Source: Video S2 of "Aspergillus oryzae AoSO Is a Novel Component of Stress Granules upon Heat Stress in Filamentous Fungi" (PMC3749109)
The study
The authors expose A. oryzae hyphae to several stresses (heat, cold, glucose deprivation, osmotic, ER and oxidative stress), image fluorescently tagged proteins to look for stress granules (cytoplasmic mRNA-protein granules), and test whether the protein AoSO is linked to them.

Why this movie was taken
It is part of live-imaging comparisons of stress granule behaviour under different stresses. It shows the wild-type strain (no Aoso deletion) expressing AoPab1-EGFP, a tagged poly(A)-binding protein used as the stress granule marker, shown in greyscale (brighter means more AoPab1-EGFP). Cells were grown at 30°C for 18 h, then exposed to oxidative stress (2 mM H2O2) for 10 min before filming. Single confocal plane, 550 ms between frames, 100 frames (about 54 s). One panel at the top of the frame, with a hyphal tip at the left; the plain grey area is blank. No clock or scale bar is visible in the first and last frames.

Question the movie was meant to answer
How does AoPab1-EGFP signal behave over time in a hypha under oxidative stress, and do any bright foci move or stay in place?

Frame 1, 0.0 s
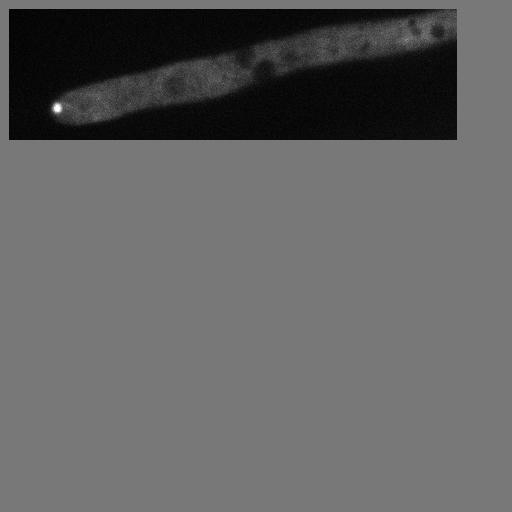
This hypha belongs to a fungus that extends only at its apices, where the cytoskeleton delivers secretory vesicles to build new membrane and wall, so a tip has a heavy demand for protein synthesis and transport. AoPab1 binds the poly(A) tails of mRNAs and normally spreads through the cytoplasm with the translating pool. In other eukaryotes, stress that blocks translation initiation releases mRNAs from ribosomes, and they condense with Pab1 and other proteins into stress granules, which exchange components with the cytosol. The movie asks whether such granules, after 10 min in H2O2, travel or stay put.

AoPab1-EGFP is already concentrated in one compact, very bright focus at the extreme apex, slightly to one side of the tip's midline. This is what a stress granule response would look like, although no unstressed view shows that H2O2 produced it. Much AoPab1 nevertheless remains diffuse along the hypha, so condensation is partial, and no comparable focus appears farther back in this plane. The rounded areas of weak signal are compartments that exclude AoPab1, probably vacuoles for the darkest and perhaps nuclei for the fainter ones. The apical position suggests that the granule is held or assembled by tip machinery, but one frame cannot separate anchoring from a granule that has just arrived.

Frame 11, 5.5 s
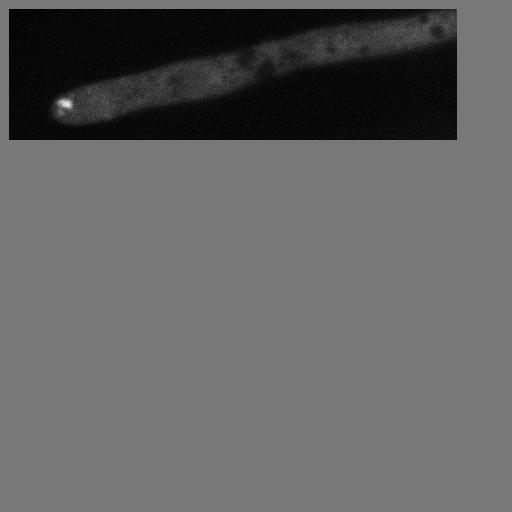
The AoPab1 granule is mobile and deformable rather than rigidly fixed at the apex. It stays compact for about the first 2 s, then pulls back from the tip and becomes lobed and elongated, leaving a weaker patch of AoPab1 on its apical side. By 5.5 s its centre has moved back by about a quarter of a hyphal width, though still within the tip dome.

The larger vacuole-like compartments farther back barely shift and the apex does not visibly retract, which argues against bulk cytoplasmic flow. A local pull is more likely, perhaps by dynein, which moves cargo away from the tip in other fungal hyphae, although diffusion or actin-based forces could also act over so short a distance. The stretching could mean that a fluid-like granule is being drawn out or that a tight cluster of smaller granules is separating; a single plane could also reveal different parts as the body turns. The diffuse AoPab1 dims by about a sixth, most simply by bleaching, while the granule's summed signal rises by roughly a quarter. The granule may be gathering AoPab1 or coming more fully into the focal plane.

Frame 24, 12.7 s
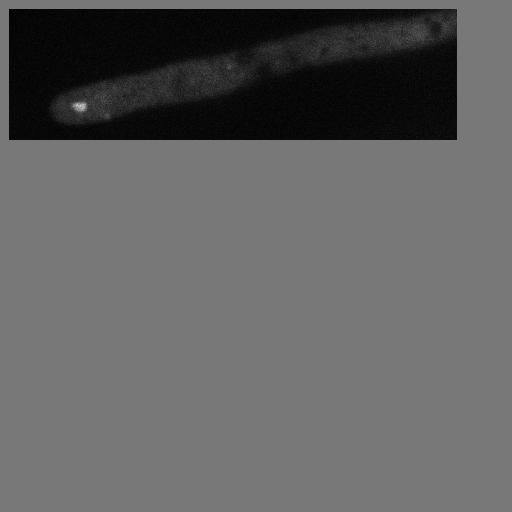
The main AoPab1 granule alternates between lingering at the apex and moving away from it, so its apical hold looks reversible. The retreat goes slightly further at 6.0 s, when a dark gap separates the granule from the weaker apical patch; the granule then swings back and is at the tip again by about 7.7 s. It stays there until about 11 s, then leaves subapically, covering nearly half a hyphal width in under 2 s and leaving no comparable focus at the apex. A. oryzae hyphae at 24 h are 3–6 µm wide (PMC7275602), so this burst is probably about 1 µm/s. A pause followed by a directed run this fast fits intermittent microtubule-motor transport better than simple diffusion, with dynein a plausible but untested driver. The apical patch vanishes as the granule returns; it may have rejoined it or left the focal plane.

Two much fainter AoPab1 foci also become visible, one near the subapical cortex and one beside the vacuole-like compartments, and both barely move. Mobility therefore differs among AoPab1 assemblies in the same cell, and the steady neighbours argue against bulk flow. The main granule dims at the moment of departure but recovers by 12.7 s, so brief defocus or stretching explains this better than bleaching or lasting loss of AoPab1.

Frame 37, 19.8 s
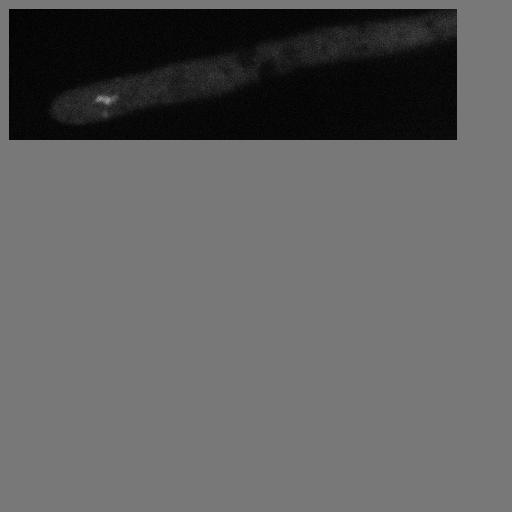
The main AoPab1 granule keeps travelling away from the apex and does not return to it this time, so it has now left the tip dome. It covers about two-thirds of a hyphal width in 7 s, but in steps: a run to about 13.8 s, a pause until about 15.4 s, a second run to about 17 s, then a slow creep. The apex stays put, so the granule itself is moving. For a hypha 3–6 µm wide (PMC7275602), the average is only about 0.3–0.6 µm/s because it includes pauses, whereas the runs approach 1 µm/s, nearer to the mean 1.7 µm/s of long organelle runs in A. nidulans (PMC9882315). That fits a bulky cargo with intermittent pulling, but actin forces or slow local flow remain possible.

From about 17 s the granule stretches along the hyphal axis and becomes lobed, as it did at 5.5 s, consistent with a soft body or loose cluster under tension. It draws level with the small cortical focus, which holds its position, and only faint signal lies between them, so fusion is not shown. Its peak dims because its AoPab1 is spread over a longer body; the summed signal falls less than that of the bleaching cytoplasm, so there is no sign of disassembly.

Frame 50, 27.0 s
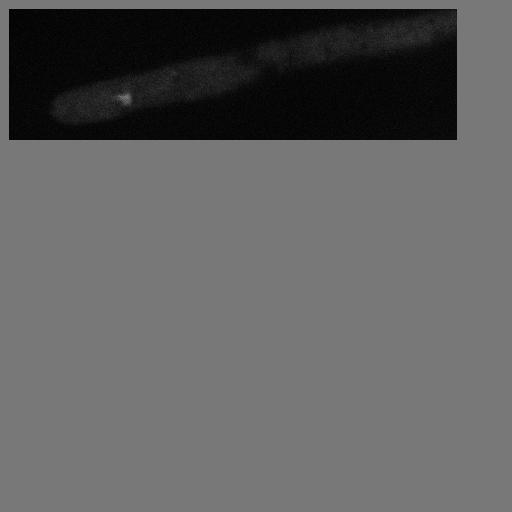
The AoPab1 granule resumes its journey away from the apex after a pause, so its transport is stop-and-go. It stays level with the cortical focus until about 22 s while shortening, then moves again, covering roughly half a hyphal width by 27 s. Its brightest part leads at 24.8 s, with a thinner tail trailing toward the tip, and the body is compact again by 27 s. This looks like a soft body or linked cluster being pulled from its front, with the rear catching up. Motors on microtubules could do this, with dynein still only a candidate.

The small cortical focus does not travel with the granule. It fades in place and is no longer distinct by 25.9 s, through bleaching, defocus or disassembly, so the pause gives no clear evidence of fusion. The apex holds still, and so do the two vacuole-like compartments that flank the hypha farther back, so the cell's fixed landmarks stay put while the granule moves. The granule's summed signal now falls faster than that of the cytoplasm, so part of it is probably leaving the focal plane or being lost.

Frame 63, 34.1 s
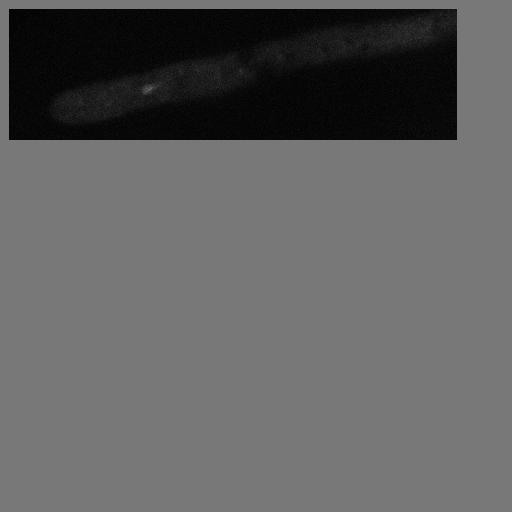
The AoPab1 granule continues away from the apex in a slow, sustained run, covering roughly two-thirds of a hyphal width in 7 s without a clear stop and drifting toward the hyphal midline. Its shape reverses polarity on the way: the tail trailing toward the tip is drawn in by about 29 s, the body turns oblique, and by 34.1 s a thin extension points ahead, with the brightest part behind. A granule pulled forward from a small attachment site could lead this way, so motors on a microtubule still fit, though rotation through the plane could give the same outline.

A second AoPab1 focus is also travelling, in the opposite direction. It is visible from about 29 s in the cytoplasm beside the vacuole-like compartments and has moved tipward by about a third of a hyphal width by 34.1 s, while the compartments stay in place. Opposite movements in one hypha argue against uniform flow and would fit bidirectional transport on microtubules, although local counterflow remains possible. A third faint focus, near the cortex ahead of the granule, appears from about 32 s and does not move. The granule loses about two-fifths of its summed signal while the cytoplasm loses about a sixth, so bleaching alone is unlikely; defocus or shedding of AoPab1 could account for the rest.

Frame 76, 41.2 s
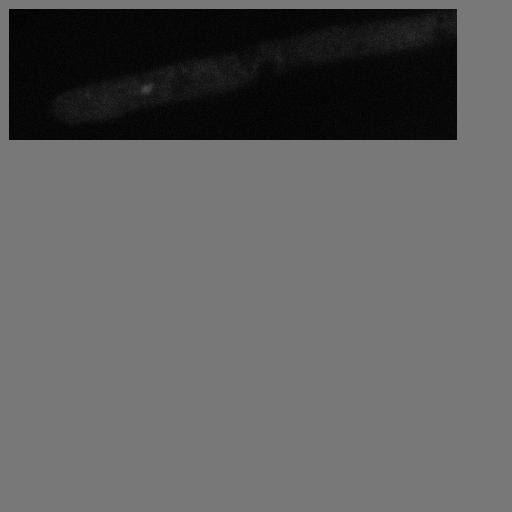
The AoPab1 granule is drawn out into a long thread, then slips back toward the tip once the thread disappears. It creeps rearward until about 38 s while its leading extension lengthens; at 37.4–38.0 s a thin AoPab1 strand reaches about one hyphal width ahead of its centre, skirting a dim compartment and meeting the small stationary focus near the cortex. The strand then fades, the body becomes compact, and from about 38.5 s the granule slides tipward, by about a fifth of a hyphal width at 41.2 s. A soft body pulled from its front and then released would stretch and recoil this way, perhaps when motors or a tether let go. The strand could also have broken or left the plane, and a weak opposing pull could drive the slip.

Other AoPab1 foci move too. From about 37 s one just beyond the far end of the strand travels away from the tip by about a quarter of a hyphal width, so it may be material pulled off the granule, though detachment is not seen directly. The focus beside the vacuole-like compartments keeps moving tipward until about 38 s, then turns back slightly. The stationary cortical focus and the compartments hold their places, so the movements are local and in both directions. The granule persists as it dims, giving no clear sign of dissolution.

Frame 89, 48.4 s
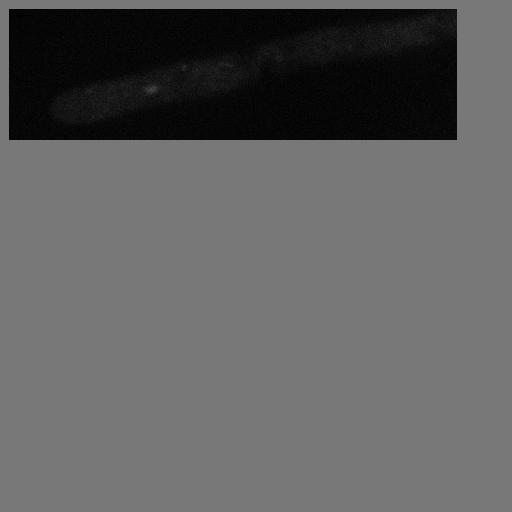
The AoPab1 granule finishes its recoil and then almost stalls. It slips a little further toward the tip until about 42 s, holds position until about 43.5 s, then creeps away from the apex by about a sixth of a hyphal width by 48.4 s. The recoil has stopped without turning into a return to the tip, so the granule may be weakly tethered, hemmed in by crowded cytoplasm, or only intermittently pulled. A displacement this small could equally be constrained diffusion. The body still deforms, changing from compact and oblique to slightly lobed, then lengthening along the hyphal axis, as expected for a soft assembly or loose cluster.

Another AoPab1 focus moves while the granule lingers. The one beyond the earlier strand pauses until about 44.5 s, then runs away from the tip by about half a hyphal width, toward the vacuole-like compartments. The small focus near the cortex ahead of the granule, present faintly since about 32 s, stays where it was and becomes clearer by 48.4 s. A faint focus also shows around 46–48 s, about one hyphal width behind the apex, but on the opposite flank from the earlier cortical focus, so it is probably a different assembly. The vacuole-like compartments do not move.

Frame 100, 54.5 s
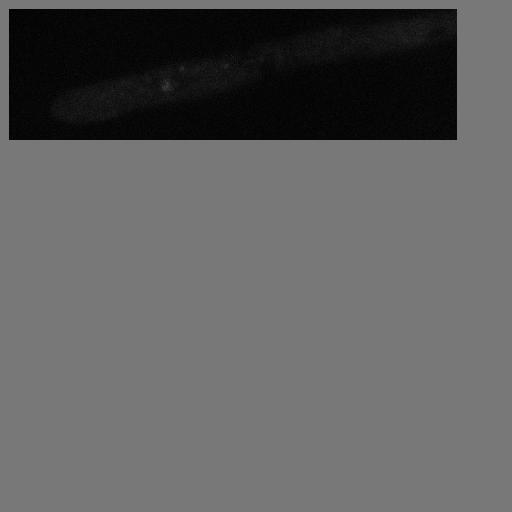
The AoPab1 granule resumes its run away from the apex, so the near-stall before 48.4 s was a pause, not permanent trapping. It moves steadily until about 51.7 s, then slows, covering nearly half a hyphal width by 54.5 s. As it slows, its body changes from stretched along the hypha to rounder, broader and slightly lobed, consistent with axial tension easing on a soft assembly or loose cluster, though rotation in the plane could look similar.

The small cortical focus ahead stays almost in place, if anything slipping slightly tipward, so the granule closes on it without visible contact. The focus that had been running toward the vacuole-like compartments moves a little farther from the tip and is lost near them by about 52 s, while the compartments themselves stay put. Stationary and moving assemblies side by side make uniform flow unlikely; intermittent motor pulling fits better, with dynein untested.

Over the movie, this granule has travelled roughly three hyphal widths from the apex. Smaller foci showed either no net movement or shorter runs in both directions. The granule is much dimmer, but bleaching and defocus prevent reading that as dissolution.

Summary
AoPab1 binds mRNA poly(A) tails. In other eukaryotes, stress that blocks translation initiation lets mRNAs and Pab1 condense into stress granules. After 10 min in H2O2, this hypha holds one bright AoPab1 granule at its extreme apex (0 s), while much AoPab1 stays diffuse, so condensation is partial. The granule pulls back and stretches until 6 s, returns to the apex by about 7.7 s, then leaves for good at about 11 s. It travels away from the tip in runs and pauses: it slows near 20 s, moves on through 22–37 s, is drawn into a strand about one hyphal width long at 37–38 s, recoils slightly until 42 s, nearly stalls, then advances again to 54.5 s, about three hyphal widths from the apex. The apex and the vacuole-like compartments stay still, and fainter foci are stationary or move in either direction, so uniform cytoplasmic flow is unlikely. Intermittent motor pulling is the best guess. Cytoplasm dims throughout, probably by bleaching; the granule keeps its signal better at first, then loses it faster between about 22 and 35 s, so defocus or shedding must add to bleaching, but dissolution is not shown.

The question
The movie answers partly. For this hypha, the answer on movement is clear: the main AoPab1 focus is mobile, sitting at the apex at 0 s, inside the tip dome at 12.7 s, and progressively farther back at 27.0, 41.2 and 54.5 s. In the same study's heat-stress movie, a granule at the tip shifts by only about a tenth of a hyphal width in the same time, so an apical granule need not travel. Smaller foci differ: some stay put (near the cortex, 9–25 s and 32–54.5 s), one moves tipward (30–38 s) and one moves rearward by about a hyphal width (37–51 s). How AoPab1 signal changes in amount is not resolved, because bleaching and the single focal plane confound brightness. The movie cannot show that H2O2 caused the focus or its motion, since it has no unstressed or pre-stress view, and one hypha cannot establish what is typical.

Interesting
First, the granule leaves the apex and moves mainly rearward, with one early return and one small recoil. This could reflect release from a tip anchor followed by dynein transport, since microtubule plus ends face the apex at A. nidulans tips (PMC5880334). I am confident of the motion but not of the driver. Benomyl, latrunculin or a conditional dynein mutant, with microtubules labelled, would test it.

Second, the granule repeatedly stretches, becomes lobed and compacts, with a trailing tail at 24.8 s and a leading strand at 37–38 s whose disappearance is followed by recoil. It may be a soft condensate under tension or a cluster of small granules. I am fairly sure it deforms, although rotation could mimic some of the shapes. Fast volumetric super-resolution imaging and partial-granule FRAP would help.

Third, small foci, some stationary and some mobile, coexist with the main granule, and one starts to move rearward just beyond the strand's far end. They may be a different RNP class, such as P-bodies, small granules riding on other cargo, or pieces of the main one. My confidence in their identity is low because they are dim. Co-imaging a decapping-factor marker, early endosomes and poly(A) RNA FISH could distinguish these.

